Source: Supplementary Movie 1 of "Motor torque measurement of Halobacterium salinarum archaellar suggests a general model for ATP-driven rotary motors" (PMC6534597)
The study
The authors fix cells of the archaeon H. salinarum (strain NRC1) to glass, attach markers of different sizes to single archaella (the filaments used for swimming), and track the markers at high speed to study how the motor behaves under different loads.

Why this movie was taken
It illustrates the three-dimensional bead-tracking method. A streptavidin-coated fluorescent polystyrene bead is bound to an archaellum of a biotinylated cell at room temperature; the cell itself is not visible. A wedge prism splits the bead's light into two images, shown in false colour (cyan above, red below) in the left panel and overlaid in the right panel, where overlap appears white. Both colours are the same bead. The bead is highest above the glass when the two images superimpose; sideways displacement between them means it is lower. The printed clock runs from 0 to 990 ms over 100 frames, about 10 ms apart. The bead size for this movie and the scale bar length are not stated.

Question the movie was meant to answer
How do the bead's position and height change over time?

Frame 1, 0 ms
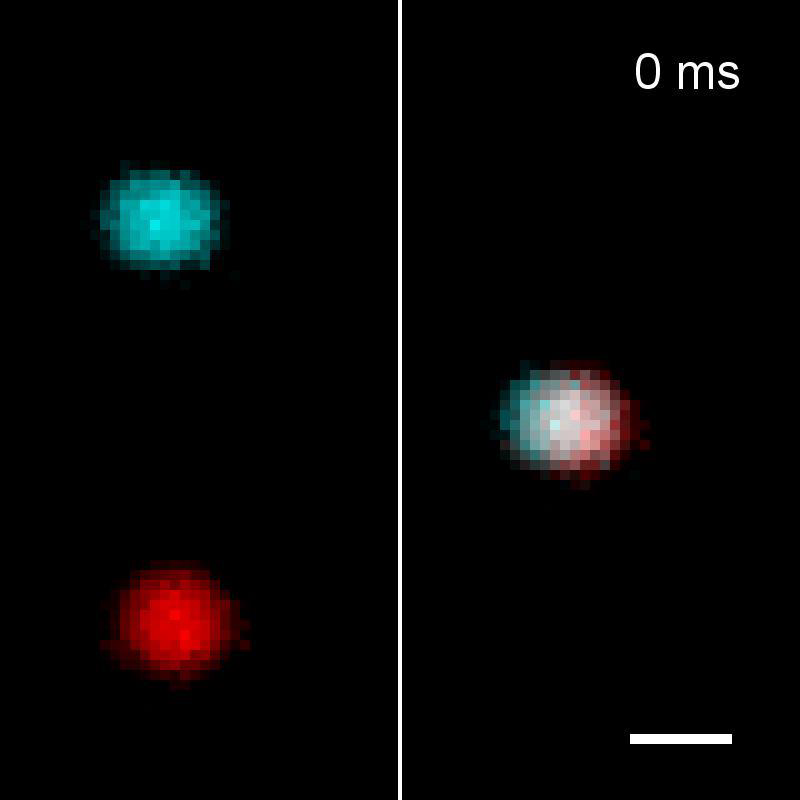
The bead reports on an archaellum of *Halobacterium salinarum*, held by a cell that is fixed to the glass and cannot be seen here. The archaellum is a helical protein filament that archaea rotate to swim. It resembles the bacterial flagellum in function, but other work shows it is built like a type IV pilus. The cytoplasmic ATPase FlaI is thought to drive it by ATP hydrolysis, acting with the membrane protein FlaJ, whereas most bacterial flagellar motors run on ion flow. In a free cell, rotation of the helix pushes or pulls the body through the medium. Here the body is anchored, so a working motor should instead carry the streptavidin-coated bead, bound to biotin on the filament, around the filament's axis. Viscous drag on the bead is the load, so changing bead size tests how the motor responds to load.

At 0 ms the bead sits somewhat below its highest point, because its two prism images overlap broadly but remain offset sideways. A tilted orbit would produce such height differences, but so could thermal wobble of a flexible filament. One frame gives a position, not a motion, so whether the motor is turning, how fast and in which direction remain open.

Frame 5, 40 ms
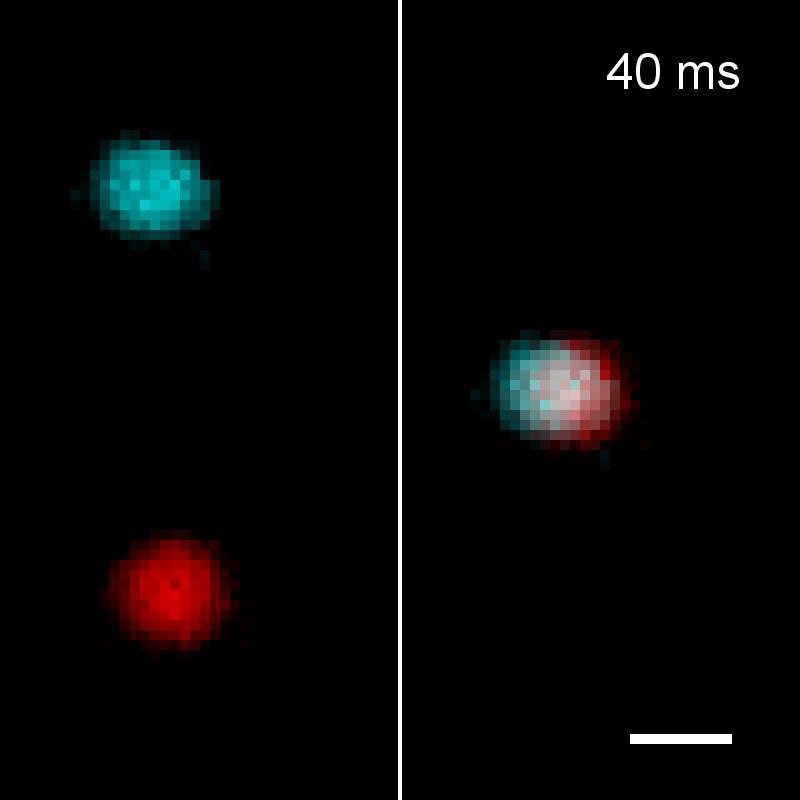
The archaellum is carrying its bead steadily to one side, as expected if the motor is turning the filament. Over 40 ms the bead moves by roughly a quarter of its own apparent diameter. Both prism images make the same shift, so this is true lateral travel. The bead barely moves in the first 10 ms, then covers progressively more ground, with most of the displacement after 20 ms.

At this scale drag outweighs inertia, so the bead should stop almost at once when the driving force stops. The quickening could therefore be a motor resuming after a brief pause, or steady rotation around a tilted orbit whose projection looks slow near a turning point. A random swing of the flexible filament is also possible. The sideways offset between the images grows only slightly, so the bead may have dropped a little toward the glass, but this is close to the noise. No full turn has been seen, so rotation remains probable, not shown.

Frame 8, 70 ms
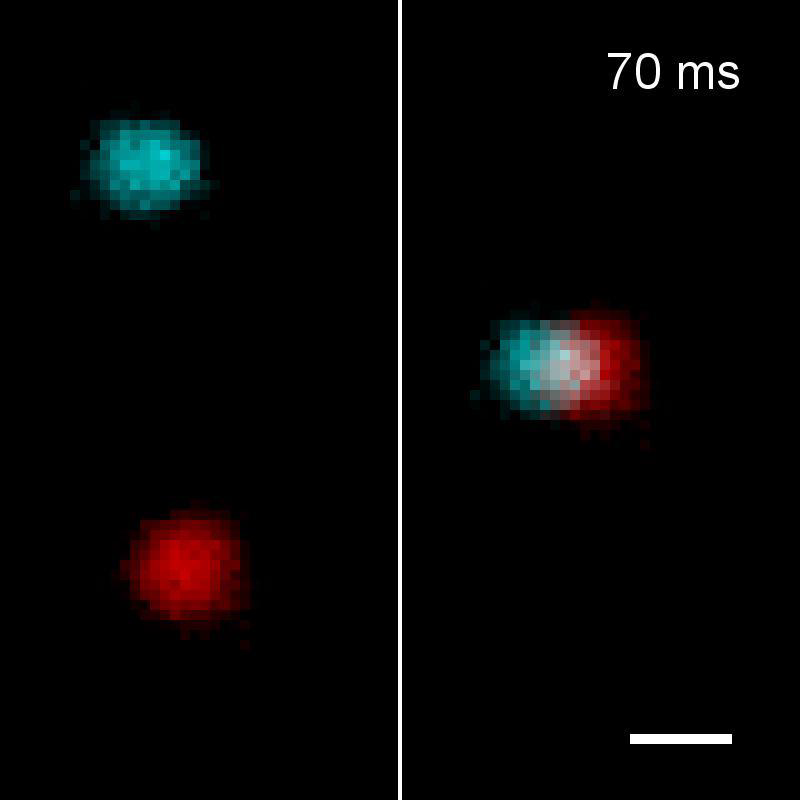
The archaellum is now carrying its bead sideways and down toward the glass together, as expected for a rotating filament whose orbit is tilted relative to the surface. Over 30 ms both prism images shift together by about a fifth of the bead's apparent diameter, while the gap between them roughly doubles. The lateral travel is spread over the interval, whereas most of the descent comes before 60 ms and then levels off, perhaps as the bead nears the low part of its path. The slight drop suspected at 40 ms is now a clear trend, well above the frame-to-frame noise.

The bead shows no obvious pause or reversal, which fits a motor working steadily against viscous drag and makes a brief random jiggle less likely. A slow bend of the flexible filament could still trace such an arc. Until the bead rises and returns to an earlier position, neither a full turn nor a rotation rate can be established.

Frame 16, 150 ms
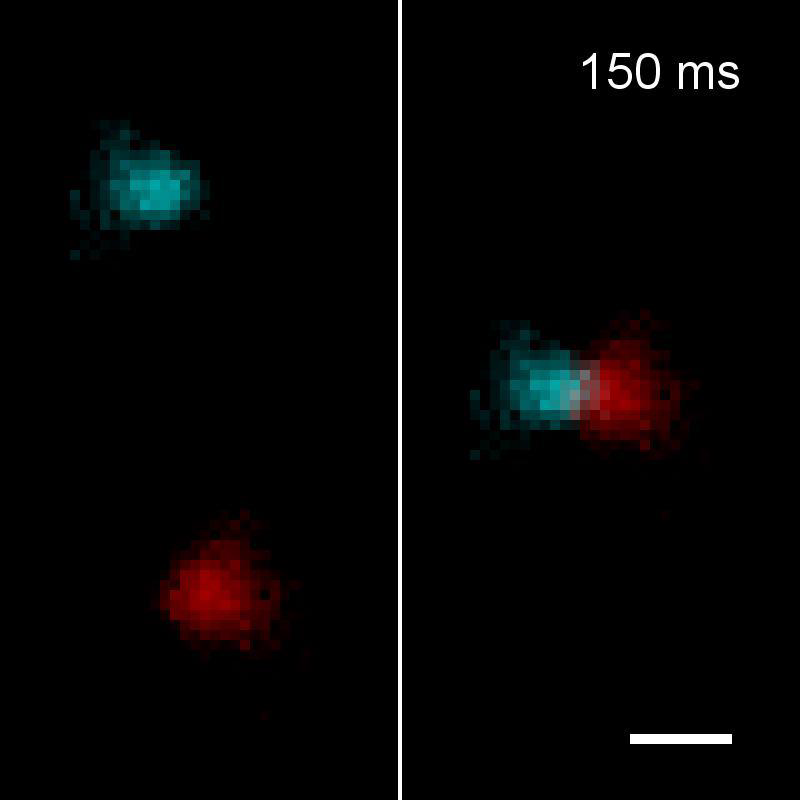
The archaellum is still carrying its bead down toward the glass, so the levelling-off I read at 70 ms was a slow stretch, not the bottom of the path. The offset between the two images grows by about two-thirds over 80 ms, leaving only a narrow overlap; they also dim and fan out, probably from defocus.

Sideways travel reverses during this descent. The bead keeps drifting in its original direction, with a little jitter at 80 ms, until about 100 ms. It then turns and moves back by about a quarter of its diameter by 150 ms. Because the bead keeps sinking steadily through this turnaround, it is more likely the edge of a tilted orbit seen in projection than a motor reversal, though thermal swinging of a flexible filament could contribute.

If height rises and falls once per turn at steady speed, a clear descent lasting about 100 ms implies at most about 5 turns per second. The bead has not yet risen, so rotation remains unproven.

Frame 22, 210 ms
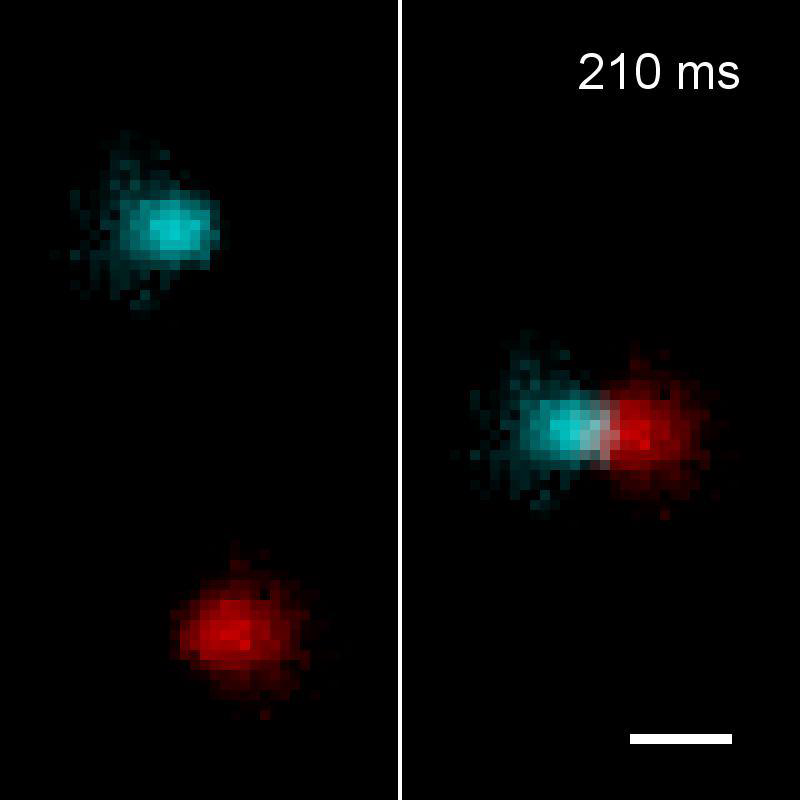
The archaellum has stopped lowering its bead but still carries it sideways, as expected when a rotating filament passes the low part of a tilted orbit, where motion runs nearly parallel to the glass. The gap between the two images stays roughly constant after 160 ms, while both shift together by nearly half the bead's apparent diameter.

The travel is uneven: most of it falls between 150 and 160 ms and between 200 and 210 ms, with little displacement between. Earlier work on this archaellum reported stepwise rotation, but two jumps separated by a dwell cannot establish steps here; thermal bending or uneven drag near the surface could look similar. Both images brighten at 210 ms, but the gap has not narrowed, so I would not call this a rise.

With no ascent yet, one turn would probably take longer than 200 ms, and rotation itself remains unproven.

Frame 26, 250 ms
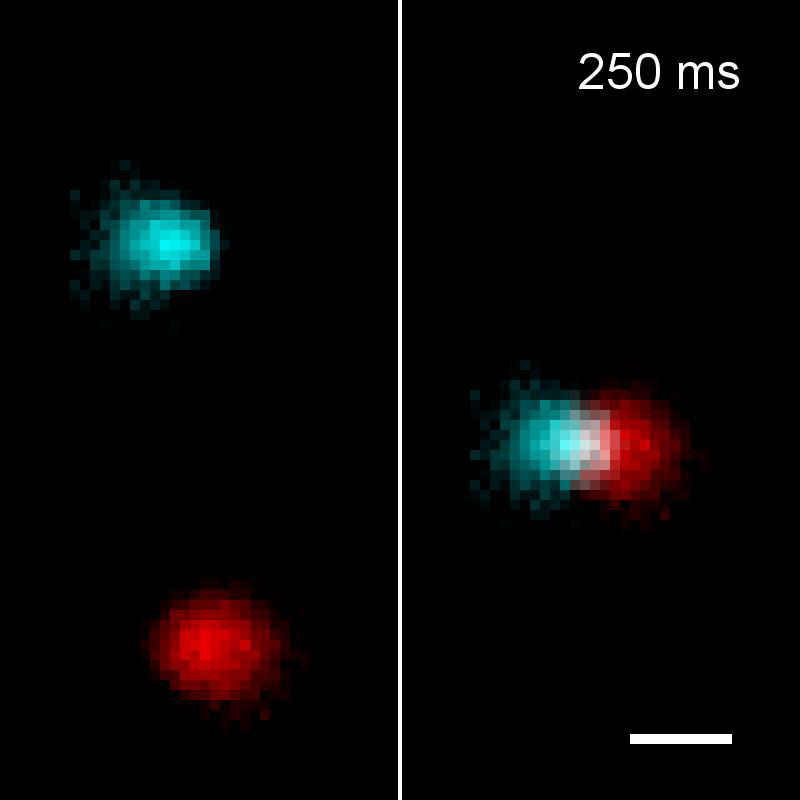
The archaellum has begun lifting its bead away from the glass, the first clear ascent in this movie and what a filament rotating on a tilted orbit should do after its low point. From 210 to 250 ms the gap between the two images narrows by roughly a quarter, and their overlap widens frame by frame. Both images also brighten, but the bead is now much brighter than it was at the same height on the way down, near 110-120 ms. Brightness therefore depends on where the bead is sideways as well as on height, and the brightening at 210 ms need not have marked the start of this rise.

The bead drifts sideways by only about a sixth of its apparent diameter, without an obvious jump, so this stretch adds no evidence for steps.

Descent, a low stretch and now ascent favour motor-driven rotation over a one-way bend. Height is now regained on the opposite side of the path from the descent, which suits a loop, although a slow swing of the filament could still return this way. If the bead was near its top at 0 ms, where the gap was smallest, and lowest at about 160-210 ms, a full turn would take roughly 0.3-0.4 s, or about 2.5-3 turns per second. That assumes steady speed, and the turn is not yet complete.

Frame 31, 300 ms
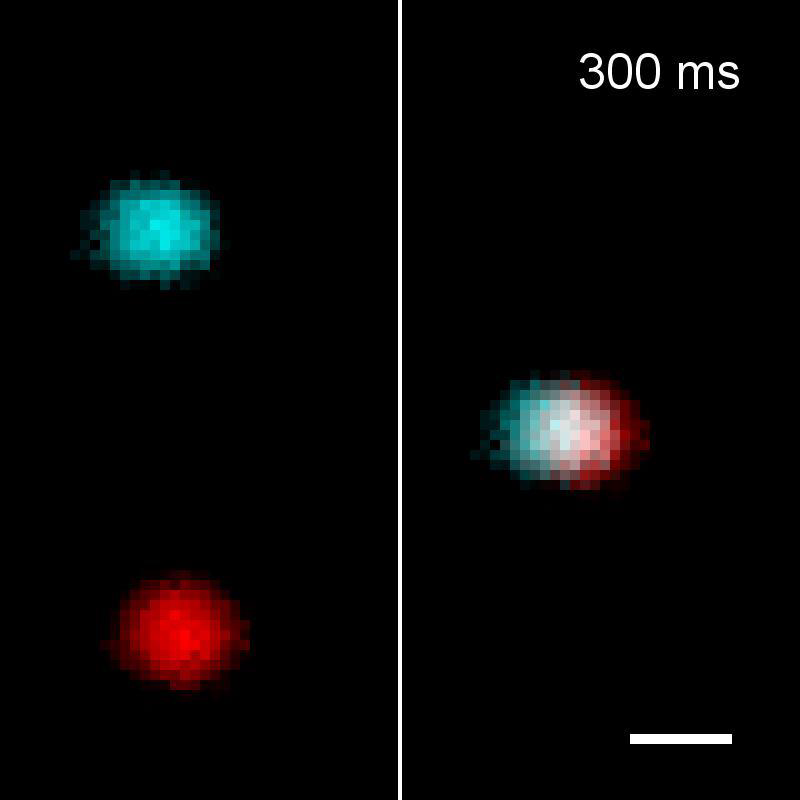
The archaellum keeps lifting its bead away from the glass, now on the upper part of its path. The sideways gap between the two images shrinks by more than half in 50 ms and the overlap widens throughout, so this ascent is sustained and well above the noise. It undoes most of the descent in about 90 ms, comparable to the roughly 120 ms that descent took. Such similar rates fit a motor driving the filament round a tilted orbit.

Lateral travel is less smooth. Both images drift slightly one way until 270 ms, then turn back and move diagonally by about a quarter of the bead's diameter by 300 ms. Because ascent continues through this turn, just as descent continued through the opposite turnaround near 100 ms, it is probably the other edge of a projected orbit. Thermal bending of the filament could contribute, and no motor reversal is required.

The bead is probably back near its height at about 40 ms but still rising, so a turn likely exceeds 0.26 s. A closed loop has yet to be shown.

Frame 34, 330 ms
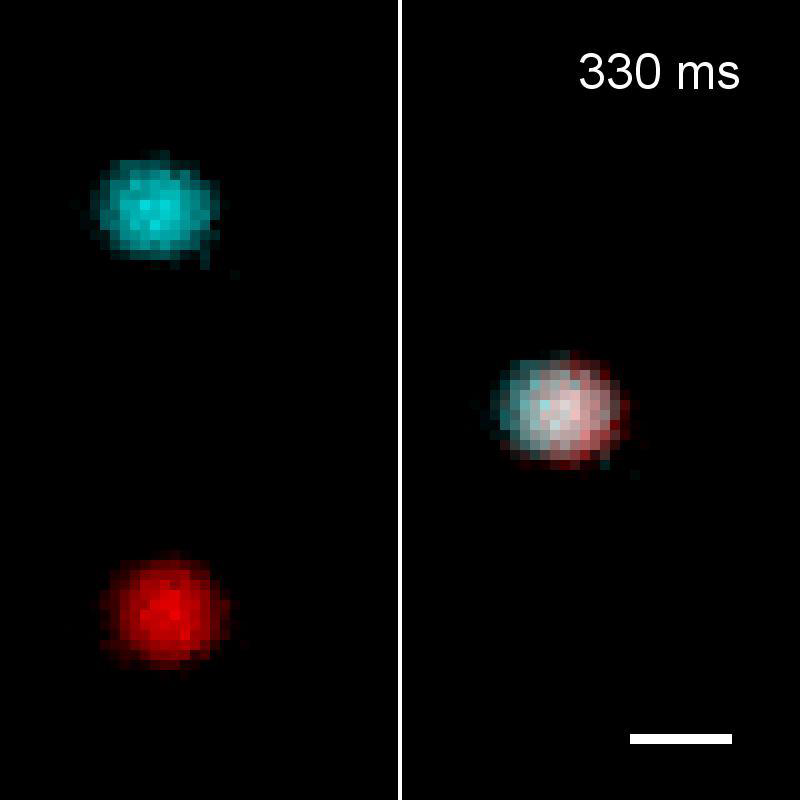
The archaellum has carried its bead once round a closed loop, the first direct sign that the filament is turning and not just bending. At about 310-320 ms the bead regains the position and height it had at 0-20 ms, to within the jitter of tracking. It passed through the low stretch travelling one way and now crosses the upper part of the path travelling the other, so height and sideways position are out of step. A simple back-and-forth swing would retrace one line; this bead encloses an area. A motor driving the filament round a tilted orbit is the best explanation, with one turn taking about 0.31 s, or roughly 3.2 turns per second.

The bead is still rising, now close to the top: the gap between the two images roughly halves in 30 ms, leaving most of the bead overlapped. Both images also travel together by about a fifth of the bead's diameter, mainly along the axis perpendicular to that gap. This travel is spread fairly evenly over the frames, with no clear jump or dwell, so the motor is probably working smoothly against drag here. Steps briefer than 10 ms or blurred by filament flexibility would not show.

A single loop could still be a chance elliptical wobble. The images have not fully superimposed, so the top has yet to be shown.

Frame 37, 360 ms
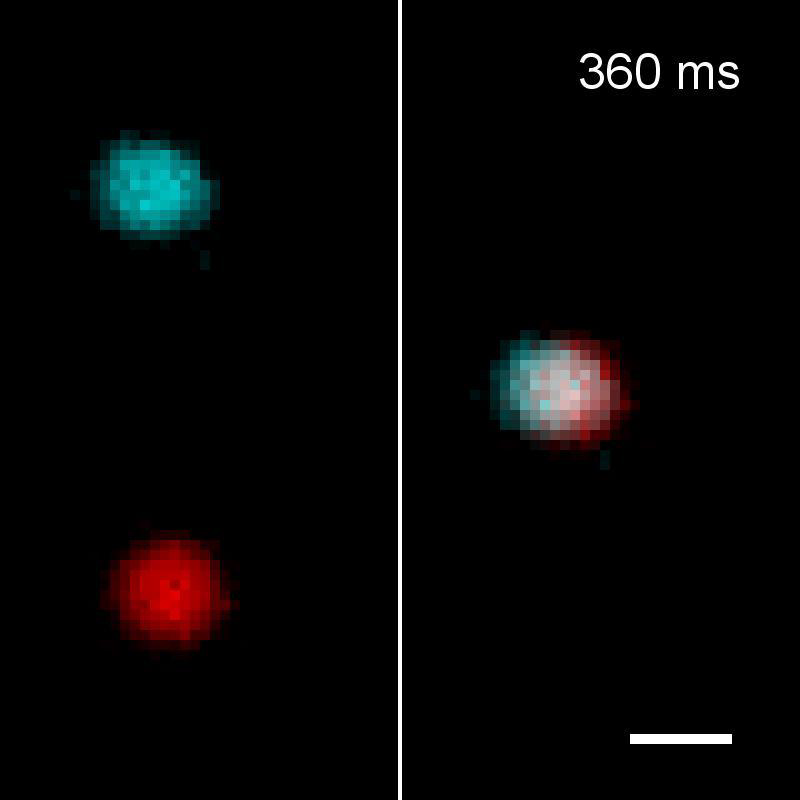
The archaellum has stopped lifting its bead but still carries it sideways, as expected when a rotating filament passes the top of a tilted orbit and moves nearly parallel to the glass. The gap between the two images no longer shrinks; it widens slightly by 360 ms, and both images dim a little. Descent may therefore be starting, but the change is close to the noise. Meanwhile both images shift together by about a fifth of the bead's diameter, in the same direction as before 330 ms and somewhat faster after 340 ms.

This continued travel suggests that the motor has not paused, although thermal bending could contribute. The images never fully superimpose, so the bead apparently turns over just short of the reference height, or only hesitates before rising further.

If the top was at about 330–340 ms, low to high took roughly 150 ms, giving about 0.3 s per turn at steady speed. A clear descent is needed to confirm that.

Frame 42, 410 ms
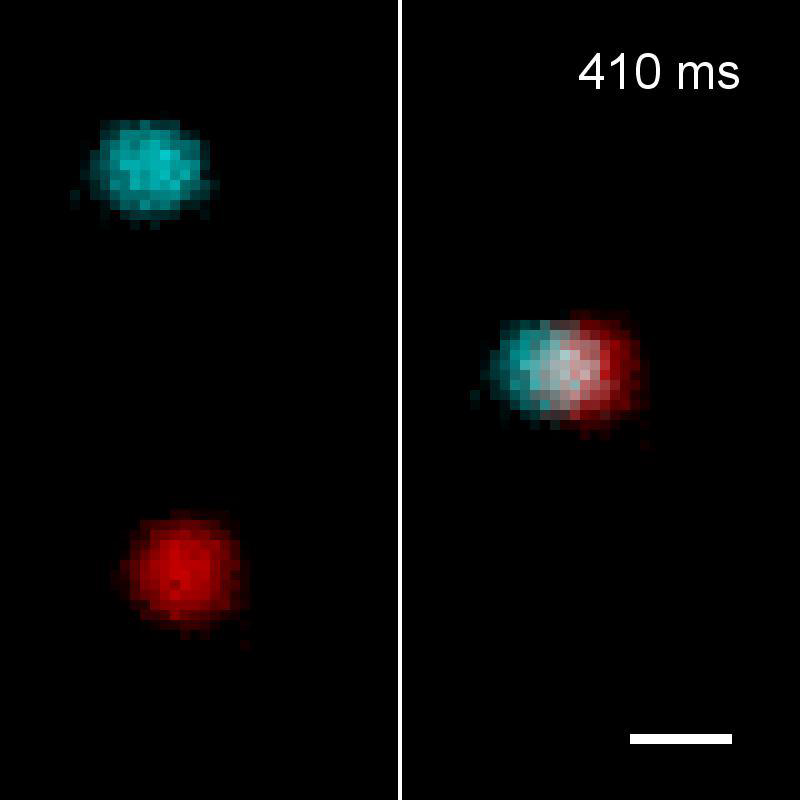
The archaellum has begun carrying its bead back down toward the glass, which makes the descent I suspected at 360 ms clear and the turnover at about 330-340 ms a real top. The gap between the two images roughly doubles in 50 ms, their overlap narrows and both dim somewhat. Most of the widening comes after 380 ms.

Sideways travel slows as descent picks up: both images shift together by about a sixth of the bead's diameter, less than they covered in the previous 30 ms. Such an exchange of lateral for vertical motion is expected when a motor drives the filament off the top of a tilted orbit. The bead hardly moves between 390 and 400 ms, but one frame interval is too short to call a motor pause.

The bead is following the same descending path as in the first loop and in the same sense, which makes a chance wobble less likely and favours rotation at about 0.3 s per turn. A second low point near 490 ms would test this.

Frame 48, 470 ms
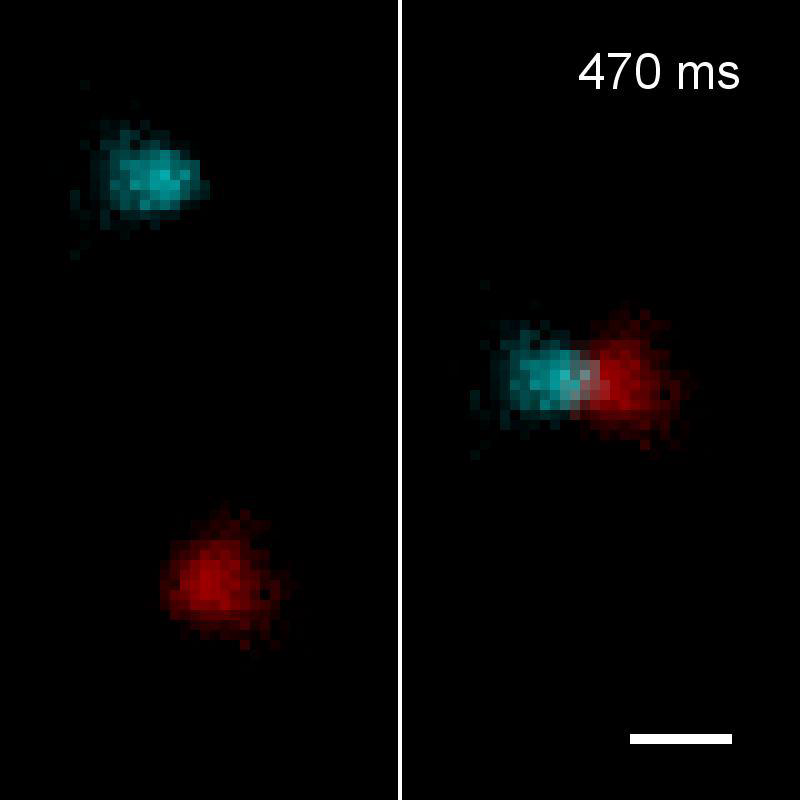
The archaellum keeps lowering its bead toward the glass, repeating the descent seen early in the movie, as expected if the motor carries the filament through a second tilted loop. The gap between the two images nearly doubles over 60 ms. Only a narrow overlap is left, much as at 150 ms, and the images again dim and fan out.

The descent is uneven: more than half of it falls between 420 and 440 ms, and it slows after about 450 ms, so the bead is probably nearing its low point. The slowing at 70 ms proved temporary, so I would not call this the bottom yet.

Sideways travel is modest and turns around at 430 ms, after which both images move back by about an eighth of the bead's diameter by 470 ms. The first descent had the same turnaround near 100 ms, so this is probably one edge of the projected orbit. The burst at 420-440 ms has no clear counterpart in the first descent, so thermal bending adding to rotation could explain it without a motor step.

Descent has now lasted about 130 ms. Repeating both the fall and the sideways turnaround strengthens the case for rotation at about 0.3 s per turn.

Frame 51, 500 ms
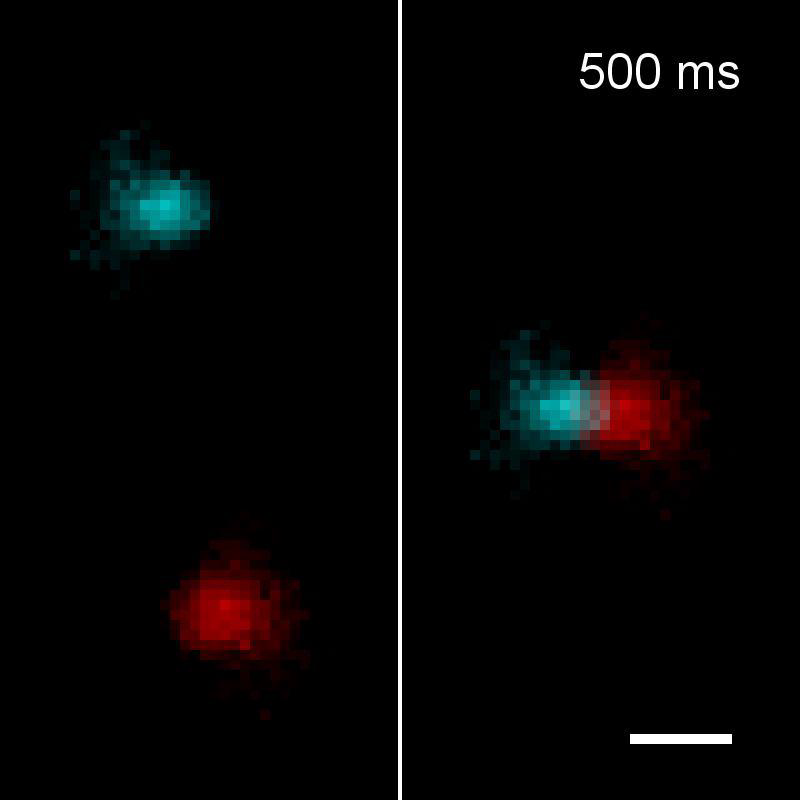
The archaellum has stopped lowering its bead and now carries it almost parallel to the glass, as expected when a rotating filament passes the low part of a tilted orbit for a second time. The gap between the two images holds nearly constant over 30 ms, while both shift together by about a third of the bead's apparent diameter, mostly perpendicular to that gap.

This travel is spread evenly over the three frame intervals. The jumps and dwell of the first low pass do not recur here, so they were more likely thermal bending or uneven drag than a feature fixed to this part of the turn.

Both images brighten slightly and develop more compact cores, much as they did late in the first low stretch, but no clear rise has begun. The first low stretch centred near 185 ms and this one falls around 470-500 ms, again giving about 0.3 s per turn. The bead crosses the low stretch in the same direction as the first time, so it is still going round the loop in the same sense. A renewed ascent would confirm the low point.

